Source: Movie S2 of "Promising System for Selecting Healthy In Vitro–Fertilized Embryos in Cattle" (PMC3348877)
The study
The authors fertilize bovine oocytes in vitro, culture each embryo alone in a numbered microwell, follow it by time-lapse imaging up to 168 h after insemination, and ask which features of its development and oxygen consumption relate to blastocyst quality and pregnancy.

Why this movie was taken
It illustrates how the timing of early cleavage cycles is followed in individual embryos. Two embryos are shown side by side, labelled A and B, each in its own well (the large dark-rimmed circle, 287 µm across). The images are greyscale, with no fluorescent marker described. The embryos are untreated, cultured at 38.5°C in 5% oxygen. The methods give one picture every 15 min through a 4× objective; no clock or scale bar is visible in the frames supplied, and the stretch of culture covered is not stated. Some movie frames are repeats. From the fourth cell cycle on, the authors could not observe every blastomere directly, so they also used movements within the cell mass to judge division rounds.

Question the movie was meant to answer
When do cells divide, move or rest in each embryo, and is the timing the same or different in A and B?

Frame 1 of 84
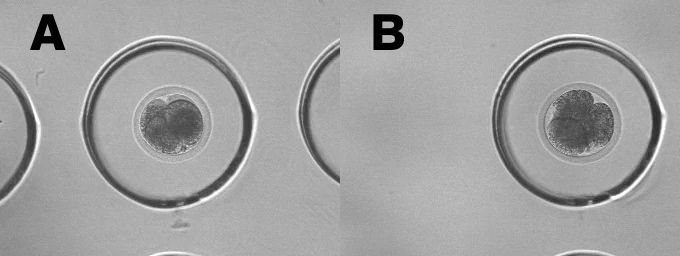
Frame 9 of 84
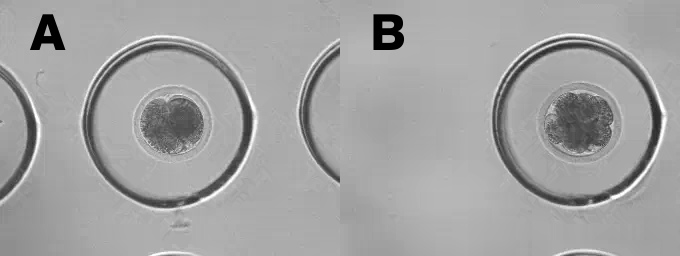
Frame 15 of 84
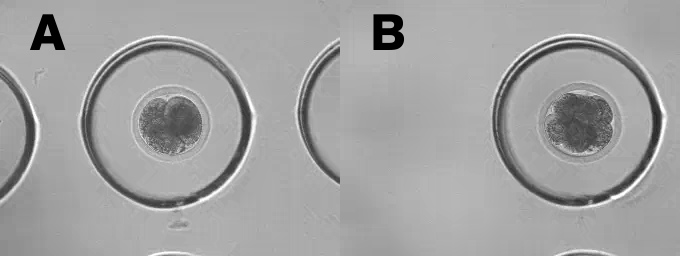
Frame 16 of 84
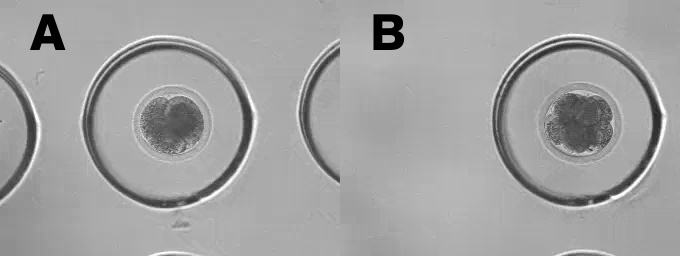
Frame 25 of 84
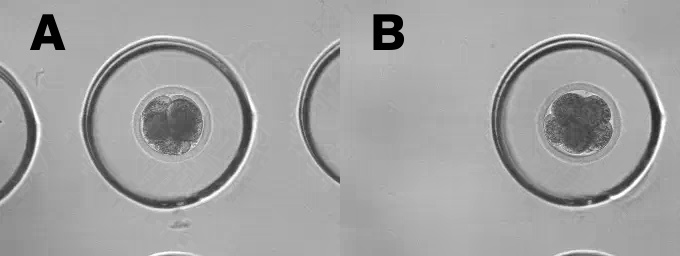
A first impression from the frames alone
Division order may reverse between B's two rounds, implying blastomere lineages with different cycle lengths. Seen: in the first round the side cell is already cleft by frame 3, while the top cell stays whole until about frames 8-9. The outer lobes then hold nearly fixed positions until frame 52, so rough lineage tracing is possible. In the second round the large upper cell is replaced by two profiles first (frames 54-55), and the lower side lobe changes only at about frames 64-66. Inference: if the upper cell is a daughter of the top cell and the lower side lobe a daughter of the early side cell, the last lineage to divide becomes the first. On the notes' 15 min clock, the cycles would be about 7.5-8 h and 10.5-11 h. The notes report staggering but do not compare its order across rounds. A timing difference that was simply inherited would preserve the order, so a reversal would point to unequal inheritance of volume or regulators, or to cell-autonomous differences at this cycle. The repacking at frames 9-12 makes the upper-cell lineage the weaker link.

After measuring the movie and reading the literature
Division order reverses in one traced pair only
In one cattle embryo a daughter of the last visible cell to divide was the first seen to divide in the next round, but its apparent sister was not seen to divide at all, so the timing difference cannot be assigned to a whole lineage.

The tests that would settle lineage, a nuclear marker and a view in depth, cannot be run on this movie. What follows concerns one embryo and six outlined cells of a presumed eight.

Embryo B divides in two rounds separated by quiet. With repeats removed (57 unique of 84 frames), the first reader's sequence is there: the side cell cleaves at frame 3, the top cell at 7, the large upper-left cell becomes two at 55, and the lower right lobe changes at 66. The last two are strong (z 16.4 and 13.6) and insensitive to region placement. The two cycles are 8.0 and 10.5 h on a 15 min clock; the paper gives 7.4 ± 1.5 h for the short fourth cycle. The bottom cell also splits at 64. So the upper-left cell precedes both other visible divisions, which favours the reader's reversal.

The upper-left cell's descent from the top cell is better supported than the reader feared. At frame 7 change appears together at the upper-left and inner upper-right positions, not in the outer cell beside them. The inner rim can then be followed. These two are probably sisters.

That link limits the lineage claim. Of the two daughters only one is seen to divide. The other keeps a round profile to frames 81-84, with a fitted radius of 14-15 px from 55 onward and no late change peak. If it truly did not divide, sisters differ by at least 4.75 h, more than the 1.75 h between the compared lineages.

Several measurements weaken this. The rim fit fails in quiet frames and gave smaller radii under other bounds. The cell's lower rim is lost or shifts at 66-67, and its patch correlation falls. The plain bottom split registers only z 4.2, so silent inner divisions are possible. Reversal of whole lineages is therefore unproven, not excluded.

The likeliest account is ordinary asynchrony between blastomeres near the lag-phase. The paper reports 4 to 16 blastomeres at lag-phase onset and some that stop cleaving; its five figures plot no single-cell timing. In human embryos, unequal sister cycles are established, and one usually slow 4-cell blastomere has the daughter with the shortest next mean cycle; elsewhere rank tends to persist. Asynchronous cleavage is common in cattle. Only a cattle example remains new. No replicate exists, and cause is untested.

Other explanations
1. Whole lineages have different cycle lengths: for, upper left (late lineage) precedes 2 of 2 visibly dividing early-lineage cells. Against, only 1 of 2 late-lineage daughters is seen to divide early; the other is among the last. About 0.15.
2. Inner upper-right cell divided in depth: for, lower-rim loss at 66-67, falling correlation, weak z at the visible bottom split. Against, one round profile to the end. About 0.2; if true in the 54-66 window, rival 1 gains.
3. Lineage error during repacking at frames 7-16: against, the paired change at 7 and a traceable rim. About 0.15.
4. Lower right was displaced at 66 rather than divided: for, its second daughter is not separately seen and the embryo shifts then. Against, a new, smaller, lasting outline. About 0.2.
5. Repeats, drift or compression: unlikely for frames 7, 55 and 66, given alignment, removal of repeats and the jitter test. Below 0.05.
6. Larger cells divide sooner: untested; profiles overlap.
These overlap and do not sum to 1.

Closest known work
Nearest: PMC5081708 (opened), human embryos at 15 min, blastomeres traced to 16 cells. It states that unequal cycles of sister blastomeres structure division periods and that division sequence varies more at the 8-cell stage. In Table 3, cell 2:2 has the longest mean cycle at the 4-cell stage in three of four groups (in the fourth, MM, 1:2 is longer), while its daughter 2:2:1 has the shortest next mean cycle in all four (20.2-22.8 h) and 2:2:2 is slower (23.8-28.7 h). Same: a slow cell gives one fast and one slower daughter. Differs: species, many embryos, full tracing; its labels seem to follow division order, so part of the sister inequality is by labelling. Left as new: only a single, incompletely traced cattle example.
PMC7571684 (opened), human: mean ranks in rounds three and four are 1.69 then 2.23, and 3.28 then 6.41, so rank tends to persist, the opposite of this pair.
PMC9604948 (opened), cattle: 39.7% of normally cleaving embryos cleave asynchronously; no lineage order in the passages read.
PMC5945782 (opened), cattle H2B imaging: lag-phase in fourth or fifth cycle; no sister timing in the passages read.
PMC9174281 (not opened; abstract opening), mouse: 4-8-cell asynchrony and outcome.

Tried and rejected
Patch correlation as a division detector: failed, since the visibly dividing upper-left cell stays at 0.96. Automated rim fitting: often at its lower radius bound and failed to mark known divisions, so only supportive for frames 55-84. Angular kymograph: good for clefts at 7 and 55, too coarse for inner cells. Frame-54 bottom change as the first round-two division: withdrawn, as one outline persists to 63. Cell volume: not measured, profiles overlap. Embryo A and Movie S1 as replicates: wrong stages.

